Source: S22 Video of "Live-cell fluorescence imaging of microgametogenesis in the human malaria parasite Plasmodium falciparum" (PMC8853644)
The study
The authors film living P. falciparum male gametocytes (NF54 strain, grown in human red blood cells) as they are triggered to form male gametes, and test what several drugs do to this process.

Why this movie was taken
It is one of several examples of cells treated with 1294, an inhibitor of the parasite kinase CDPK4 (10 µM, 3 h at 37°C before imaging). Gametocytes are then activated by adding them to ookinete medium, which contains xanthurenic acid, at room temperature. SiR-tubulin (magenta) labels microtubules, WGA-488 (green) the host red blood cell membrane, and Vybrant DyeCycle Violet (blue) DNA. Single merged panel; each frame is a maximum intensity projection of a widefield z-stack (0.2 µm steps, 100x objective). The paper describes early-stage filming as covering 0-10 min after activation, in short fluorescence series separated by brightfield viewing. No clock or scale bar is visible in the two frames checked; the time between frames is not known.

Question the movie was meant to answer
In a 1294-treated gametocyte, what happens over time to cell shape, microtubules, DNA and the host red cell membrane?

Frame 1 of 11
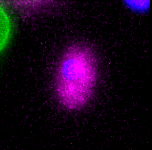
This is a male gametocyte, the sexual blood stage of *P. falciparum* that makes male gametes. Its mature form is normally an elongated crescent inside a red cell, held in shape by microtubules under its surface. In untreated cells, cooling and xanthurenic acid act through cGMP signalling and calcium to activate CDPK4. Within minutes the parasite disassembles the cortical microtubules, rounds up and breaks out of its host. It also replicates its genome three times, building mitotic spindles in the nucleus and axonemes in the cytoplasm, before flagellated gametes emerge. Inhibiting CDPK4 with 1294 tests which of these steps need the kinase.

Here the cell is already a plump oval rather than a crescent, so it has probably begun or completed much of its rounding. SiR-tubulin is spread through the cytoplasm with no resolvable cortical bundles or axonemes. It is brightest beside and over the nucleus, which could be an organising centre or early spindle, though widefield blur cannot separate that from pooled tubulin. DNA forms one compact, off-centre mass, with no sign of partitioning. No WGA outlines this parasite, while a neighbouring red cell is strongly labelled; the host membrane may already be lost, but weak labelling is possible, and escape itself was not seen.

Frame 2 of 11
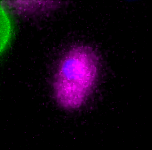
The parasite is holding its state, with no visible step forward in gamete formation over this interval. It stays a plump oval, slightly more slanted and a little narrower toward the end away from the nucleus, but no closer to a sphere. That difference is small enough to be slight turning or focus.

Tubulin remains most concentrated over the same side of the nucleus, so this enrichment is a stable feature rather than noise. It could be microtubules at an organising centre or inside the nucleus, but no spindle rod, separated poles or axoneme can be resolved. The DNA is still one compact mass of similar size, with no obvious gain in signal. In *P. berghei*, CDPK4 is needed to load the replication machinery and begin genome duplication, so a block there would fit, but the elapsed time is unknown and two frames cannot show arrest. The parasite still has no WGA outline, leaving its host-membrane status unresolved.

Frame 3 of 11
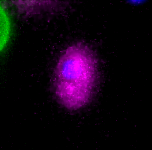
The parasite still shows no clear step toward gametes. Its slant has reversed and the end away from the nucleus has regained only part of its earlier width, as expected from slight turning or refocusing rather than progressive shape change. The cell remains oval, about 1.6 times as long as wide, as it was at the start, and is not becoming spherical.

Tubulin at the nucleus now looks slightly more compact, but keeps the same side and overlaps the DNA. That persistence suits a nucleus-associated microtubule focus, perhaps an organising centre or short spindle, though no rod or separated poles can be made out. A weaker tubulin patch in the opposite half was already there, and it is too diffuse to call an axoneme.

The DNA stays a single mass without obvious enlargement or brightening. This remains compatible with replication being blocked without CDPK4 activity, but with an unknown interval it could also be simply too early. The parasite still has no WGA outline.

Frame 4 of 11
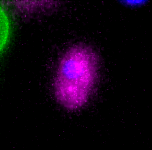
The parasite is still holding, and its nucleus remains at the same apparent stage. Tubulin keeps its densest patch over the same side of the nucleus, with no elongation into a rod and no second pole. If this is a microtubule focus or short spindle, it is not visibly maturing; a spindle lying along the viewing axis could look similar in a projection.

In the opposite half of the cell, the weaker tubulin patch has a slightly tighter bright spot in almost the same place. Its persistence argues against pure noise, but it has not grown into a filament. It is probably a small local accumulation of tubulin, not evidence of axoneme assembly.

The DNA stays compact and undivided, without clear gain, which still fits blocked replication but does not prove it. The slight slant has returned, so the outline fluctuates without rounding further. WGA still marks no membrane around this parasite.

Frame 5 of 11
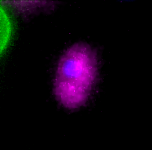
The parasite remains stalled in appearance, with no new spindle, axoneme or nuclear division over this interval. Tubulin still concentrates on the same side of the nucleus, and its densest part looks slightly smoother and more compact. The background is also less grainy here, so that difference cannot be read as microtubule assembly. In *P. berghei*, CDPK4 acts in first-spindle assembly as well as replication loading (PMC5457135), so a focus that persists without becoming a clear bipolar spindle would fit its inhibition, though the unknown time span still leaves delay possible.

The weaker tubulin accumulation in the opposite half also persists. Its brightest point keeps its place in the cell and has not drawn out into a filament, again giving no sign of axoneme growth. The DNA stays a single rounded mass with no gain in signal, the cell stays oval, and WGA still marks no host membrane around it.

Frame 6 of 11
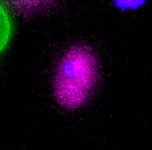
The parasite still shows no step toward gametes, even as the tubulin signal becomes grainier. Because that grain also fills the empty background, it reflects a weaker signal relative to noise and not microtubules fragmenting.

The focus over the same side of the nucleus stands out through the noise, still without a rod shape or a second pole. The opposite half remains broadly tubulin-rich. Its spot is less distinct but still brighter than the cytoplasm around it and close to its earlier position, so the grain has probably masked it rather than the parasite having dispersed it.

The DNA remains one mass and looks slightly smaller and dimmer, the opposite of what genome duplication would produce. Bleaching or display scaling could explain this, so it is not evidence of DNA loss. A strongly DNA-stained body has drifted back into view at the edge, but its identity is unclear, so it is no guide to this cell's DNA content.

The cell stays oval, with no WGA outline.

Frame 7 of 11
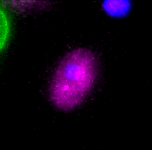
The parasite has turned by a further 12 degrees or so but still shows no step toward gametes. Its oval body is more tilted and keeps the same proportions, while the nucleus, the tubulin beside it and the patch in the opposite half keep the same general order. The focus beside the nucleus now lies slightly nearer the middle of the cell. Turning of the whole cell with a little rolling explains this better than internal remodelling, and the cell has not rounded further.

The tight tubulin spot in the opposite half is clearer again as the grain eases, at the same end of the turned cell. It is probably a small, lasting accumulation, and it remains a patch, with no axoneme growing from it.

Tubulin beside the nucleus looks a little broader and more uneven, but no rod or paired poles can be resolved. DNA is still one rounded mass, about as large as before and no brighter, so there is still no sign of replication or division. This continues to fit CDPK4 inhibition, with delay still possible. WGA marks no host membrane around the parasite.

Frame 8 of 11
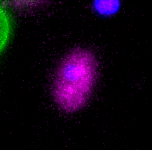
The parasite again makes no visible move toward gametes. Its long axis has swung partly back, undoing much of the tilt seen in the last frame, so the oval body is probably rocking passively rather than remodelling its shape, and it has rounded no further.

Tubulin keeps both of its enriched sites. The patch in the opposite half survives although the signal is grainy again, which supports reading it as a real, lasting accumulation. It looks more diffuse, but the grain can account for that, and no axoneme extends from it. The tubulin beside the nucleus still overlaps the same side of the DNA, without a resolvable rod or second pole.

The DNA remains one rounded mass of about the same size and slightly dimmer, so genome duplication still has no support here. Longer persistence makes a CDPK4-dependent block more plausible, but the unknown interval cannot exclude delay. WGA still outlines only the neighbouring red cell.

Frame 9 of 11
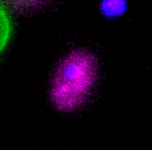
The parasite still takes no visible step toward gametes; it has mainly rocked again. Its long axis tilts back toward the frame 7 orientation, and the tubulin patch in the opposite half moves with that end of the cell while the nucleus barely shifts. This repeated back-and-forth supports passive turning over directed remodelling. The oval keeps its proportions, about 1.6 times as long as wide, so it is neither elongating nor rounding further.

Tubulin beside the nucleus looks somewhat more compact and still overlaps the same side of the DNA. It has varied this much before without maturing, so I would not read it as spindle assembly; no rod or paired poles can be resolved. The opposite patch has produced no axoneme.

The DNA is still one rounded mass, slightly crisper, and its visible area has shrunk a little more. That continues a gradual fading, probably bleaching of the DNA dye, and gives no support to replication or division. A block from CDPK4 inhibition still fits, and WGA still marks no membrane around the parasite.

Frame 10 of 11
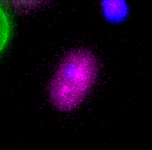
The parasite again holds its state, with no new step toward gametes. This time its oval body barely turns, keeping the tilt and proportions of the last frame, and the cell has still not rounded into a sphere.

The tubulin beside the nucleus stays in one compact focus overlapping the same side of the DNA, with no rod or second pole resolved. The patch in the opposite half keeps its place and sends out no axoneme. Tubulin specks now lie over the nucleus too, but similar grain covers the cell, so they are not evidence of new spindle microtubules.

The DNA remains one mass and is a little dimmer again. This is part of a steady decline since the start rather than a fluctuation, most likely bleaching, so replication is still unsupported, although fading could hide a small gain in DNA. Lasting tubulin foci beside an undivided, unenlarged nucleus fit a block from CDPK4 inhibition, probably before or at the first spindle, though delay remains possible. WGA still outlines no host membrane here.

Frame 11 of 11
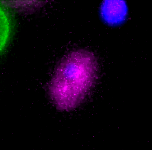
The parasite ends the movie with no visible step toward gametes. Its oval body keeps almost the same tilt and has not become a sphere. Tubulin beside the nucleus keeps about the same size and shape, with no clear rod or paired poles. The opposite patch persists without an axoneme.

The DNA is still one rounded mass, and its visible area is now about a third smaller than at the start. That gradual loss of signal is probably dye bleaching; neither replication nor division is supported. Together, the frames fit a cell that probably left its crescent form before filming but stalled around replication and first-spindle assembly. That separation has a precedent: *P. falciparum* lacking CDPK4 still becomes spheroid on activation but forms no flagella (PMC8561384), so shape change can proceed while the nuclear programme is blocked. Delay, or a cell that was not competent to activate, remains possible without a known time span. WGA still outlines only the neighbouring red cell, so the movie cannot show whether or when this parasite escaped its host.

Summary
On activation, a male gametocyte normally dismantles the cortical microtubules that hold its crescent shape, rounds up, leaves its red cell, replicates its genome three times and builds spindles and axonemes. Calcium-activated CDPK4 helps start the nuclear part, and 1294 inhibits it.

In this treated cell, that programme makes no visible progress. Elapsed time is unknown, so only frame numbers can be given. At frame 1 the parasite is already a plump oval, so rounding had probably begun before filming. From frames 1 to 11 it stays about 1.6 times as long as wide and ends some 20 degrees more tilted, with reversible rocking on the way, most evident in frames 7 to 9. Tubulin remains diffuse, with a focus overlapping one side of the nucleus and a weaker patch in the opposite half. Neither becomes a resolvable bipolar spindle or axoneme. DNA remains one compact mass whose signal fades steadily, its visible area ending about a third smaller, probably through bleaching. WGA outlines a neighbouring red cell but never this parasite.

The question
The movie answers partly. Shape: the cell is oval from frame 1 and never becomes a sphere; the crescent-to-oval change, if it happened, was not filmed. Another 1294-treated cell (S18 Video) does shorten, from about 2.4 to 1.4 times as long as wide, so the drug does not prevent rounding. Microtubules: two tubulin accumulations persist (frames 1, 4, 9, 11), without a clear spindle or axoneme. In a parasite from the same study not described as drug-treated (S4 Video), a long spindle rod and then fibre-like axonemes are plain, so structures that large would probably show here; a short spindle could still hide in the blur. DNA: it stays a single mass, without enlargement, brightening or division (frames 1 to 11), though a saturated nuclear core and fading limit detection of a small gain. Host membrane: WGA never marks one here, so escape before filming and weak labelling cannot be separated. The pattern fits a block at replication and first-spindle assembly, but delay, a non-activated cell and the lack of a time-matched control prevent attributing it to CDPK4 from this cell alone.

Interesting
1. The tubulin patch away from the nucleus persists and moves with its end of the cell (clear in frames 4, 9 and 11). Another treated cell (S19 Video) also concentrates tubulin in the half away from its nucleus. It could be a cortical microtubule remnant or a misplaced organising centre. I am fairly sure it is real, unsure what it is. Expansion microscopy with centrin, SAS-6 and tubulin staining would distinguish these.

2. The nuclear tubulin focus persists without maturing, so the cell may still nucleate or gather tubulin without CDPK4 activity. In *P. berghei* lacking CDPK4, the organising centre looks unchanged at two minutes, yet 3-4 axoneme bundles grow from a single centre by 10-12 minutes (PMC8789139). The focus here may therefore be an unconverted organising centre, seen before such late nucleation. Confidence is moderate for the focus, low for its nature. Kinetochore and EB1 markers, and 1294 washout, would show whether it is a stalled spindle.

3. The cell stays oval, as if rounding were incomplete, although *P. falciparum* without CDPK4 is reported to become spheroid (PMC8561384). Residual cortical microtubules or an unreleased host membrane might restrain it, or oval may be its resting state after rounding. Confidence is low. Filming from before activation with and without 1294, alongside a parasitophorous vacuole marker and a second red cell marker, would test this.

